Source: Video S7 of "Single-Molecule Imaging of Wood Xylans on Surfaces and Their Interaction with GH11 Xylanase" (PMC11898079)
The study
The authors use high-speed atomic force microscopy (HS-AFM) to image xylan, a plant cell wall polysaccharide, from birchwood and beechwood on two surfaces in liquid, and test how it responds to an endoxylanase. No cells are involved.

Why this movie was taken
It shows beechwood xylan (BEX) assemblies on AP-mica (mica treated with the aminosilane APTES) with GH11 xylanase from Neocallimastix patriciarum. In these experiments the enzyme is added during imaging to about 11.8 nM, in 100 mM sodium phosphate buffer, pH 6; the moment of addition in this clip is not stated. There is no fluorescence: colour shows height, dark low and bright high, on a scale of 0 to over 6 nm. Single panel, tapping mode, field about 150 by 150 nm with axes in nm. The printed clock runs from 0 s to 77 s. The scanning tip can itself disturb the sample.

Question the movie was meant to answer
What, if anything, happens to the xylan assemblies when xylanase is present, and can the enzyme be seen?

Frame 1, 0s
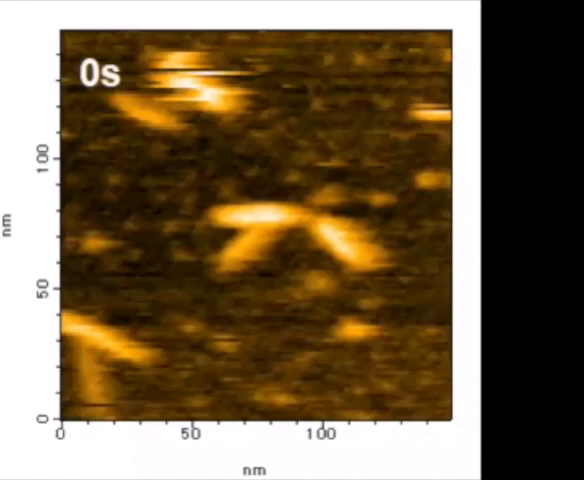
The system is a plant polysaccharide held on a charged surface, with an enzyme able to cut it. Beechwood xylan has a β-1,4-linked xylose backbone with scattered methylglucuronic acid groups. At pH 6 these acids are negative and the APTES amines positive, so electrostatic attraction probably holds the xylan down. GH11 xylanases are compact proteins a few nanometres across that grip several xyloses in a cleft and hydrolyse bonds within the chain. The experiment asks whether the enzyme shortens, thins or loosens the assemblies, and whether it can be seen doing so.

The xylan now forms discrete, fairly straight rods about 25 to 40 nm long. Three converge near the centre and two meet at an angle at the lower left. They stand several nanometres tall, well above the roughly half-nanometre thickness of one chain, so each is probably a bundle; the tip exaggerates their widths. The upper-left cluster is broken into streaks, suggesting that its xylan is loosely held and moves as the tip passes. Small, lower particles lie between the rods, including one near the right edge. They could be xylan fragments or enzyme, and height alone cannot identify them. Nothing yet shows cleavage, or that enzyme is present.

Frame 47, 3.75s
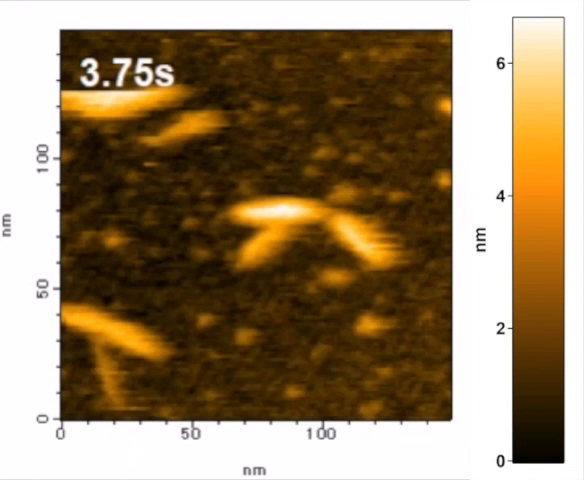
The beechwood xylan is behaving as two populations: firmly adsorbed bundles that hold their shape, and a loosely held group at the upper left that keeps rearranging. The three central rods and the lower-left pair keep their arrangement and roughly their lengths, while the whole field shifts several nanometres together, which is stage drift and not xylan movement. Against that steady reference, the upper-left xylan changes within fractions of a second: its pieces line up into one long, bent strand at about 2 s, then appear as a long rod with a shorter one beside it. Weak or patchy contact with the amine-coated surface probably lets these bundles swing and slide, helped by thermal motion and the tip. Their separation is not evidence of cutting, because the contact is reversible.

The small particles mostly hold their places relative to the rods, so they look adsorbed. None is seen docking on xylan and shortening it, so enzyme action remains undemonstrated.

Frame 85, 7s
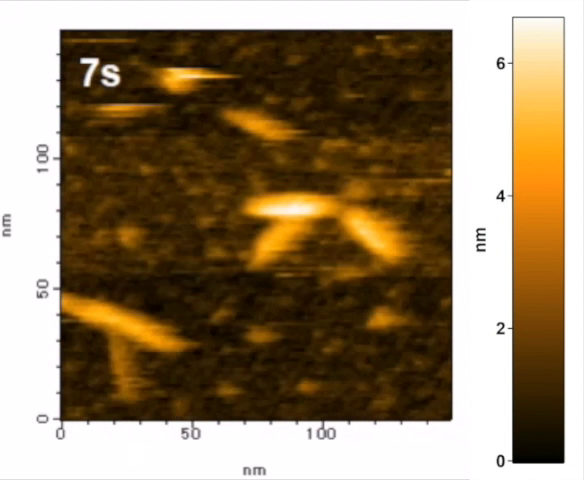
One loosely held xylan bundle has found a firmer hold, while its larger neighbour is still moving. Between 3.75 and 5 s the shorter upper-left rod slides about 25 nm away from the larger one, far more than the drift, and turns by roughly 45°. It is caught as broken streaks in mid-move at 4.25 s, then keeps its new position and angle through 7 s. It stays about 30 nm long, so it moved as an intact bundle. Probably its acidic groups met a better set of surface amines; thermal motion or a push from the tip could have freed it first.

The larger bundle leaves its earlier position and by 7 s shows only as a short tall piece and a separate streak. A rod moving between scan lines would look like this, so its apparent shortening is not evidence of cutting. The central and lower-left rods remain intact, and no particle can be identified as xylanase.

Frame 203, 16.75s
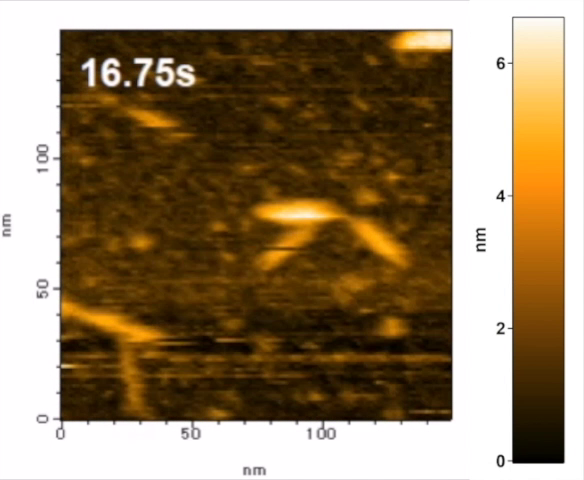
The firmer hold seen earlier was only temporary: the small xylan bundle keeps its place until about 9.75 s, then comes loose again. It is in streaks at 10 to 10.25 s, then lies as a whole rod about 20 nm long at a different angle several times: steep at 10.5 s, flat at 11.5 s, steep again at 12.5 s and tilted at 15.25 s, with broken images between. Because a whole rod of similar length keeps returning, the gaps probably reflect movement between scan lines, not cleavage. By 16.75 s only a thin rod lies in the upper-left region, possibly this bundle or part of its larger neighbour.

At 13 s a tall bundle about 45 nm long lies above the central group for one scan and is gone 0.25 s later, so xylan also lands and leaves within a fraction of a second. Another tall assembly shows at the right edge from 12.5 s and at the top right from about 14.5 s.

The central bundles keep their arrangement but look narrower from about 10 s, as does the lower-left pair, which suggests a sharper tip or a force change more than enzymatic thinning. At 15.25 s the outer part of the longer lower-left bundle is missing for one scan while a tall piece lies folded back beneath it; it is back at 15.5 s but then repeatedly streaked, so this end is loosely held and its shorter look at 16.75 s is not evidence of cutting. No particle is identifiable as xylanase.

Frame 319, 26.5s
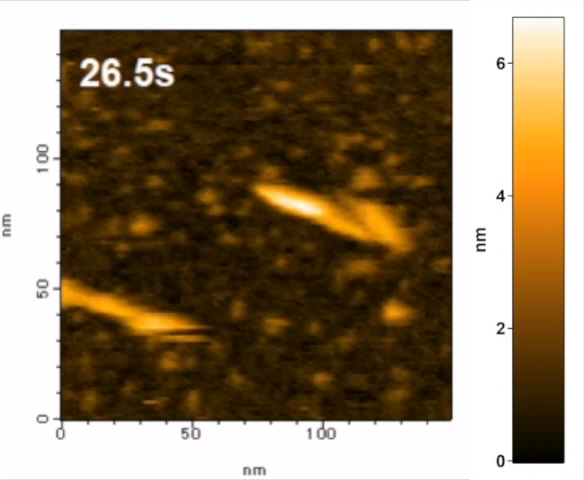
Xylan bundles that had seemed firmly held now reorganise in two places at once. The central trio keeps its arrangement until about 24.5 s, when its lower-left member starts to break into streaks. By 25.75 s that member has left and the tall rod is itself streaked, and by 26 s the tall rod has turned by roughly 20° and a lower segment continues from it alongside the right-hand rod. Probably the loosened member swung about the junction and settled there, since bundles lying side by side gain contacts with each other; detachment of that member with sliding of the others is also possible.

The shorter lower-left bundle flickers between a stub and its full length from 18.5 s and is long again at 21.5 and 24.75 s, so it is moving, not being digested stepwise. At 25.75 s it leaves its site, and the outer end of the longer bundle thickens from about 3 to 4 nm tall. It probably swung up and packed against that end. The two rearrangements come within about 0.5 s of each other without a jump in background height, so a shared push from the tip is possible but not recorded.

The loose upper-left xylan is gone. Small particles are now about twice as dense as at the start, roughly 4 per 1000 nm², while the background noise has not fallen. Particles therefore seem to be settling, although a sharper tip may have resolved some of them. Most stand only about 1 nm tall and none is identifiable as xylanase.

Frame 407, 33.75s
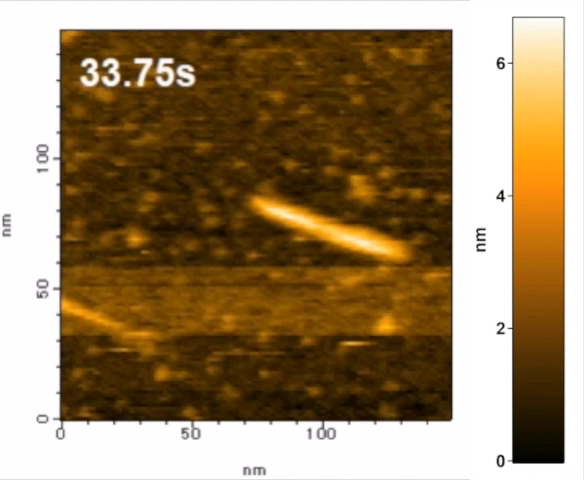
The central xylan bundles reorganise again, this time from a fork into one straight rod. The fork holds its shape through 31.25 s, narrows at 31.5 s and is a single rod by 31.75 s. Its overall length stays about 60 to 65 nm while its right half rises from about 3 to more than 4 nm, so the branch probably swung in and packed against or onto its neighbour, gaining contacts along its length. Departure of the branch would not readily explain the added height. The step takes about half a second and ends in a more compact assembly, unlike progressive enzymatic thinning. Tip-sample contact becomes unstable only after this, from about 32 s, so no disturbance is recorded before the merger, although an unrecorded push from the tip remains possible.

The shorter lower-left bundle, now lying against the outer end of the longer one, is sharp to about 29.25 s and often streaked from 29.5 s, so its free end is probably mobile. It is nearly lost at 33.75 s, where it meets a height jump in the scan, but it was whole at 33 s, so cutting is not shown. The small particles mostly move with the drift, and none is identifiable as xylanase.

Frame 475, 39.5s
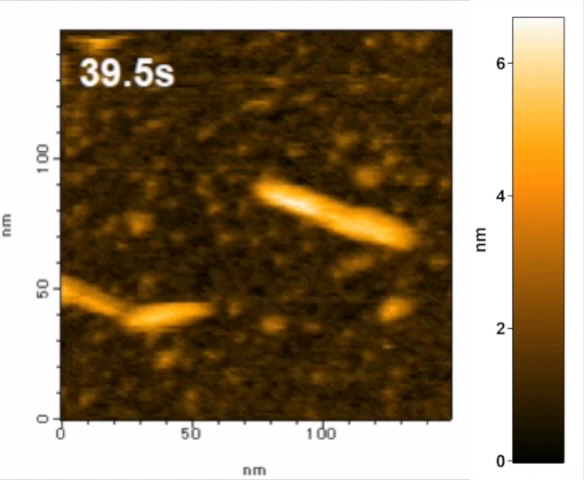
The xylan settles into a stable arrangement. The merged central rod stays about 60 to 65 nm long through 39.5 s, with a slight shoulder where its two segments meet, so the packing lasts and is not a passing collision. It looks broader from 34.5 s, but so does the lower-left xylan, which points to changed tip contact more than added chains.

The shorter lower-left bundle is whole again by 34 s, about 30 to 35 nm long, so its near loss at 33.75 s was not digestion. It remains against the longer bundle, but its free end is doubled or streaked in single scans, as at 34.25, 36.75 and 37.25 s, and has turned only slightly by 39.5 s. It is probably pivoting on the contact at its other end.

The small particles keep their places between the assemblies. One beside the shorter bundle's free end has been there since the start and stands only about 1 nm above the surface, so it could as well be a xylan fragment as adsorbed enzyme. It does not dock on either assembly, and neither assembly shortens progressively, so xylanase action remains undemonstrated.

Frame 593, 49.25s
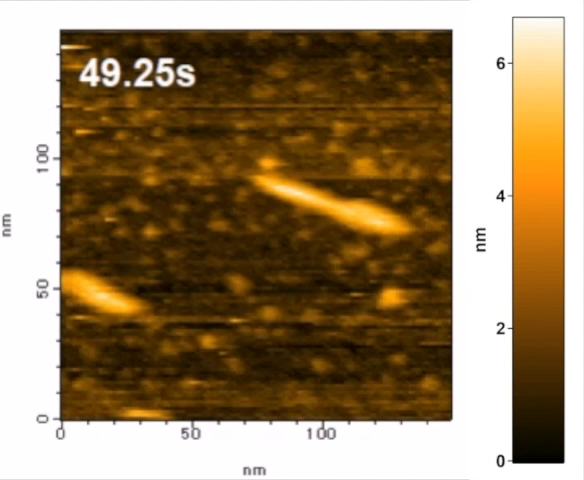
A visiting xylan bundle and the lower-left pair now rearrange together. The shorter bundle keeps its place and length through 45.75 s. At 46 s it is streaked while a tall streaked piece lies about 20 nm away, and at 46.5 and 46.75 s a rod about 30 to 35 nm long lies there whole in the same scans as the intact shorter bundle. A second, mobile bundle has therefore arrived. At 47 s the shorter bundle looks doubled. By 47.5 s its site is empty, the visitor is gone, and the longer bundle's remaining part is broader and taller, which lasts to 49.25 s. The central rod does not broaden, so a blunter tip does not explain this. Either mobile bundle probably packed alongside the anchored one. The abrupt loss is not evidence of digestion, and the tip may have helped.

The central rod looks slimmer from about 48 s and 3 to 4 nm shorter than at 40 s, while a particle near it does not shrink. Its apparent width has varied with tip contact before, so lost chains, tighter packing or a tip change could all explain this.

A particle becomes distinct near the lower-left pair at 45 s and another, about 3 nm tall, beside the central rod's upper end at 47.5 s. The second is close to the 3.2 nm the same study reports for this xylanase on bare mica, but height alone does not identify it. The xylan at the lower edge comes into view as the field drifts a few nanometres away from that edge.

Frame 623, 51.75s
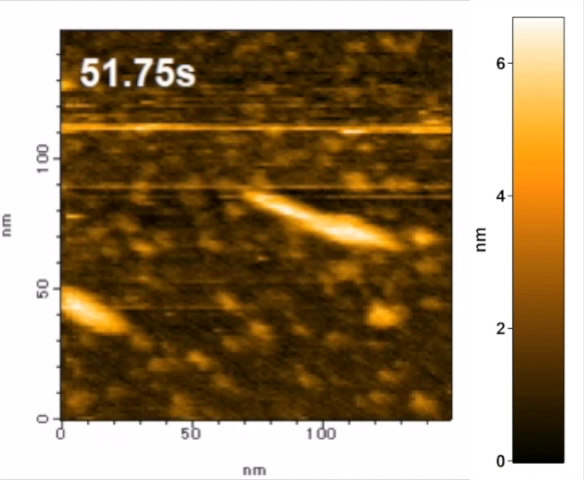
The central xylan assembly briefly moves and then returns, so its packing and its hold on the surface are resilient. At 50.5 s it appears as zigzag, sideways-displaced pieces while the nearby particles and the lower-left xylan stay sharp, so the rod itself was moving between scan lines. By the next scan, 50.75 s, it is whole again at about 60 nm, at nearly the same angle and place relative to its neighbours. Weak multipoint contacts with the amine surface probably gave way and re-formed, perhaps after a tip push; lasting cleavage is not seen.

The particle at its upper end stays about 2.5 s, to 49.75 s, and is lost by 50 s. One about 2.5 nm tall is established just beyond the opposite end at 50.5 s, around the time the rod is displaced, and stays. Both are near the height expected of this xylanase, so leaving and rebinding is possible, but so are unrelated xylan fragments, and no path joins them.

The xylan at the lower edge leaves view between 49.25 and 50 s as the field drifts back toward that edge by about 4 nm, so it was probably stationary throughout.

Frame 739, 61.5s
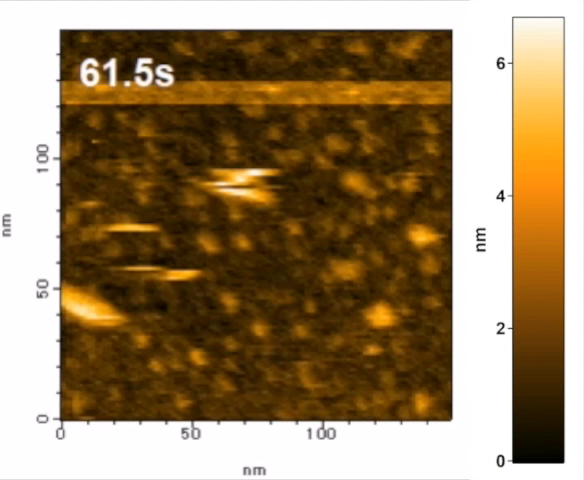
The central xylan assembly loses its hold on the surface abruptly, after seconds of stability. Through 60.75 s it lies in place, about 55 to 60 nm long, with its shoulder where the two segments meet. Streaks near its upper end from 56.25 to 57.75 s, probably mobile xylan passing by, leave it unchanged. At 61 s, one scan later, the whole rod is gone and only thin streaks and a small residue at its right end remain. At 61.5 s zigzag pieces lie near its former left end, with more streaks toward the lower-left xylan. These could be one assembly caught several times as it moves, separated segments or other xylan, so they do not show fragments made by cutting. The neighbouring particles stay put, so the xylan moved, not the field.

Weak electrostatic contacts probably failed together, perhaps under a tip push. The rod was somewhat slimmer in these last seconds than when it first merged, but it did not keep shrinking from 52 s on, so hidden enzymatic loosening is possible and not shown.

The particle just beyond the rod's right end remains at about 3 nm after the xylan leaves, so it is probably held by the surface. Small particles are now about two and a half times as dense as at the start, with no drop in background noise, so material keeps settling; it may be enzyme, xylan fragments or both. The lower-left xylan remains adsorbed.

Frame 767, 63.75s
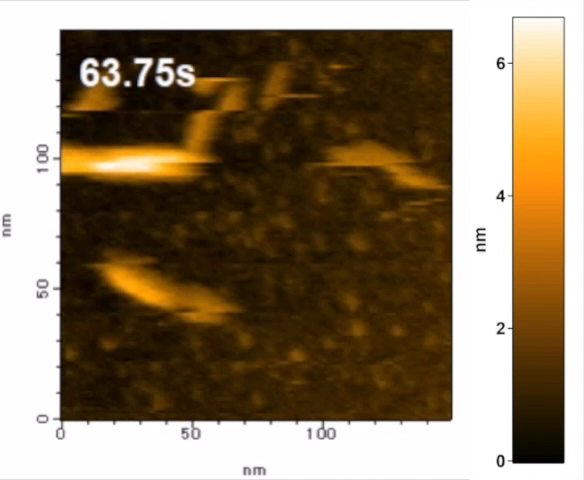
The central xylan is now moving rapidly on a surface that still holds its neighbours. Its site is bare at 62 s, a short piece lies near the lower-left xylan at 62.25 s, and from 62.75 to 63 s displaced streaks sweep across the centre. At 63.25 s they give way to a partial rod with zigzag pieces. Xylan is therefore leaving and revisiting the area, probably through repeated weak contacts, and the short pieces need not be cut products.

The change at 63.75 s is mainly a slide of the imaged area that continues during the scan: particles in its lower part reappear about 38 nm across in the same arrangement, and features higher up are probably displaced by about 70 nm. The lower-left xylan, previously clipped by the field edge, is exposed as a rod of roughly 55 nm and has probably not grown. With that larger displacement, the tall rod beyond it lies on ground that was outside the field before, so it was probably exposed and did not move there. The bundle across from it lies about where the moving central xylan would now appear, so it may be that xylan.

Particles on the shared ground look only about a third as tall as before, so tip contact has changed too, and fainter particles from here on do not mean that enzyme or fragments left. No particle is identifiable as xylanase, and cleavage remains unproven.

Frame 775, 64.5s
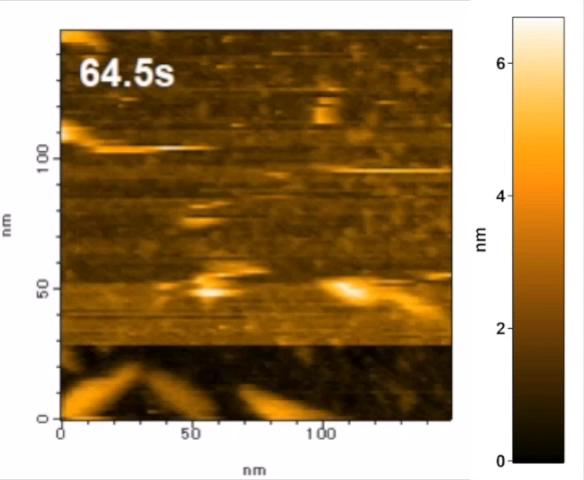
A very long xylan assembly loses its surface hold almost at once. At 64 s the imaged area has jumped again, exposing the tall rod as a structure over 100 nm long and up to about 6 nm high, probably several bundles packed end to end and partly overlapping. By 64.25 s most of its length is gone: a tapering stub remains at its far end, with jagged pieces and a broadened branch near the other. The paired upright bundles and the other nearby rods stay put, so this xylan itself moved. Losing a stretch this long and thick within one scan fits detachment, probably helped by the tip, better than enzymatic cutting, which would have to break many chains.

At 64.5 s the upright pair is reduced to streaks, but the measured background height jumps too, so disturbed tip contact may explain this. The rods scanned beyond that jump keep their shape. Xylanase is not identifiable.

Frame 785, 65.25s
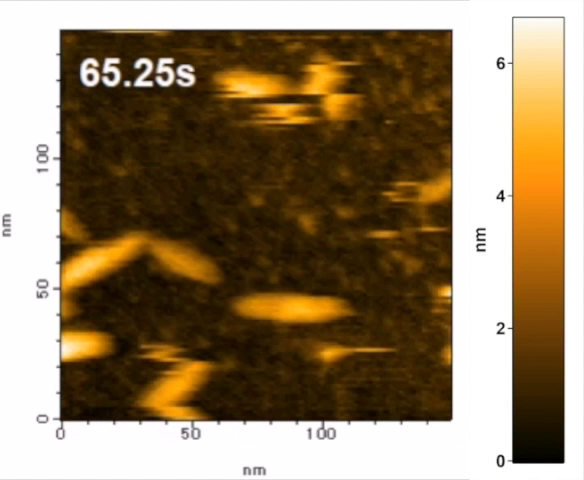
Xylan bundles a few tens of nanometres apart now behave differently, so hold on the surface varies locally. Two bundles meeting at an angle keep their junction, angle and lengths through 65.25 s. They serve as a reference across the roughly 50 nm jump of the imaged area at 65.25 s, which also exposes the tall xylan near the lower edge.

Against that reference, most of the neighbouring xylan is lost. The paired upright bundles and the two-part rod beyond them, sharp at 64.25 s, are reduced to streaks and a few pieces at 64.75 s, and neither is back at its site at 65.25 s, when the background is even. Their loss was therefore real and not just disturbed tip contact. Detachment within about half a second, probably helped by the tip, explains it better than digestion.

The separate rod beside the angled pair has also left its site by 64.75 s. At 65.25 s a smooth rod about 45 nm long lies nearby, some 20 nm away and turned by 20 to 30°. It is probably the same bundle, intact, swung on weak contacts and briefly outside the field, or one of the other loosened bundles resettled. Broken pieces across the upper centre are probably more of this mobile xylan. No bundle shortens stepwise, and xylanase is not identifiable.

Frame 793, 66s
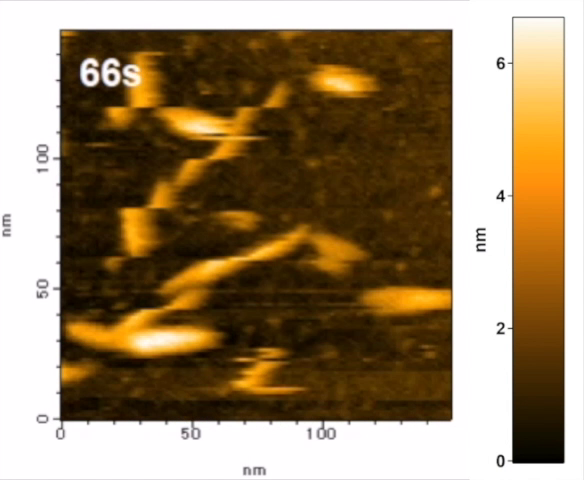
Much of the xylan stays bound, and its apparent reshaping comes mostly from the imaged area sliding during the scan. By 66 s known features are displaced by about 35 nm near the lower edge but about 60 nm at the angled pair. This shear can explain why one arm of the pair looks longer and thinner and the other shorter, so neither growth nor cutting is implied. The smooth rod that recently resettled keeps its place and length at 65.5 s, so its new contacts are holding.

The slide exposes more of the tall assembly: about 60 nm long and over 6 nm high, with another bundle meeting its left end, so probably several bundles packed together. The stepped diagonal xylan above lies mostly in newly imaged ground and could be a moving bundle or a sheared one. The ragged piece near the lower edge keeps changing outline around one site, probably because it is only partly anchored. Neither xylanase nor stepwise shortening is identifiable.

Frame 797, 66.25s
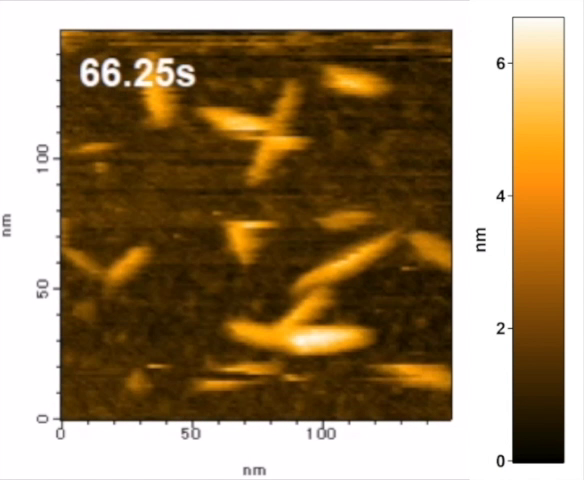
Most of the xylan stays bound: the apparent shift of its assemblies grows from about 5 nm near the top to nearly 60 nm near the lower edge, so the imaged area has moved again. The angled pair supports the earlier shear explanation, because its longer arm measures about 45 nm again instead of 60 and keeps its junction with the other arm. The tall assembly and its attached bundle also keep their form.

The stepped diagonal xylan now straightens into a steep rod and a wedge-shaped piece below it, so much of its stepping was shear. The gap of about 15 nm between them is new, but the wedge starts abruptly at one scan line, so a bundle moving mid-scan explains it at least as well as cutting. Near the lower edge, one bundle breaks into streaks and is probably loosely held. The small V-shaped xylan comes from newly exposed ground. Xylanase is not identifiable.

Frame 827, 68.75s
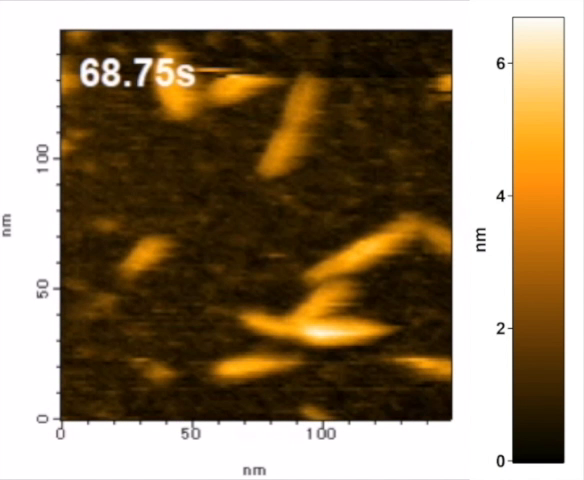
The loosely held xylan now leaves the upper half of the field while firmly held bundles stay. The imaged area drifts only about 5 to 7 nm, so these losses are xylan moving. By 66.5 s one arm of the small V is gone and the wedge is down to a streak. By 67 s the bundle lying against the steep rod has left, the upper-right bundle is only a thin streak, and the wedge shows again in pieces. The wedge is almost absent from 67.5 s but returns as streaked pieces at its old site for one scan at 68.5 s, so it is moving about that site or being revisited, not steadily dissolving. The other bundles go within about a second without stepwise shortening, which fits detachment, probably with tip help, better than digestion.

The steep rod stays about 40 nm long, so losing its neighbour did not free it. Its broadening at 68.75 s is shared by other xylan, so blunter tip contact is likely.

Beside the upper-left rod, streaks from 67 s become a bundle about 25 nm long by 68.75 s: probably mobile xylan being caught, perhaps the lost neighbour. The bundle near the lower edge that had broken into streaks is also coherent again, so it was not cut. Xylanase remains unidentifiable.

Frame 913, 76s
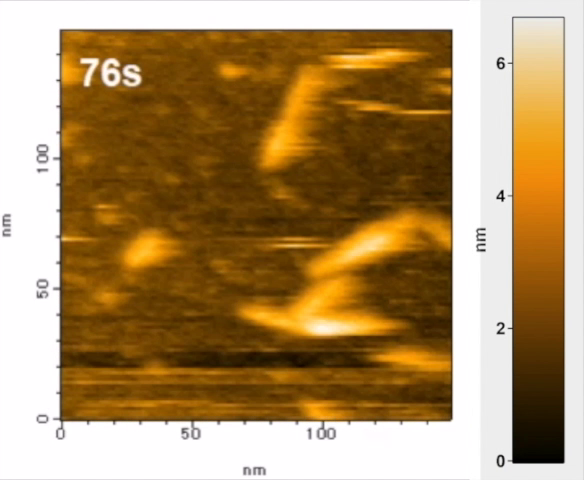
The beechwood xylan keeps sorting by how firmly it is held: the loose bundles leave while the anchored framework persists. The lower-edge bundle is caught leaving in successive scans. It is still in place at 70.5 s, turned nearly upright at 70.75 s, and a streaked piece about 20 nm along at 71 s; by 71.25 s its site is empty and streaks lie some 60 nm away beside the bundle at the right edge. One bundle rotating and then sliding off explains this sequence, and digestion does not, because turning precedes the loss and no stepwise shortening is seen.

The upper-left rod and the bundle beside it are sharp at 70 s, break into shifting streaks from 71.25 s and are gone by 76 s. Streaks on the other side of the steep rod from 74.75 s could be this xylan moving on, though no path joins them.

The steep rod, angled pair and tall assembly keep their lengths and junctions; their brightening at 76 s accompanies a raised background, so it is not growth. Brief streaks recur from about 70.5 s, and in most scans from 72.75 s, in the gap between the steep rod and the angled pair where the wedge of xylan had been. They are probably a mobile remnant of that xylan, though enzyme touching down is possible. Neither neighbour shortens, and xylanase stays unidentified.

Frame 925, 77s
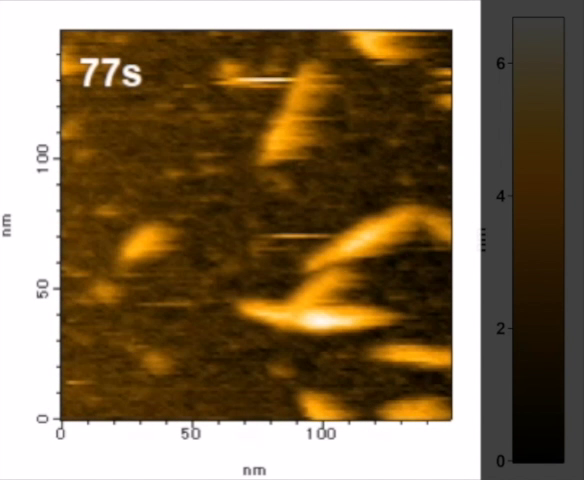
The beechwood xylan ends the clip as it has behaved throughout, with an anchored framework that persists while loose xylan moves around it. The background falls back at 76.25 s and the steep rod, angled pair and tall assembly keep their lengths and junctions, which supports reading their brightening at 76 s as a measurement shift.

The streaks beside the steep rod's upper end are gone by 76.5 s, when a streaked piece appears on its other side and then dwindles to a thin line by 77 s. This may be one bundle hopping past the rod, but no path joins the two sites. Xylan also enters at the top edge by 77 s, against the few nanometres of drift, so it probably moved in itself; the xylan at the lower edge was largely exposed by that drift.

The streak between the steep rod and angled pair still recurs in the gap once held by the wedge of xylan, so a loosely tethered remnant is the simplest reading, with enzyme possible. No neighbour shortens, so this stretch shows xylan mobility but neither demonstrable cleavage nor identifiable xylanase.

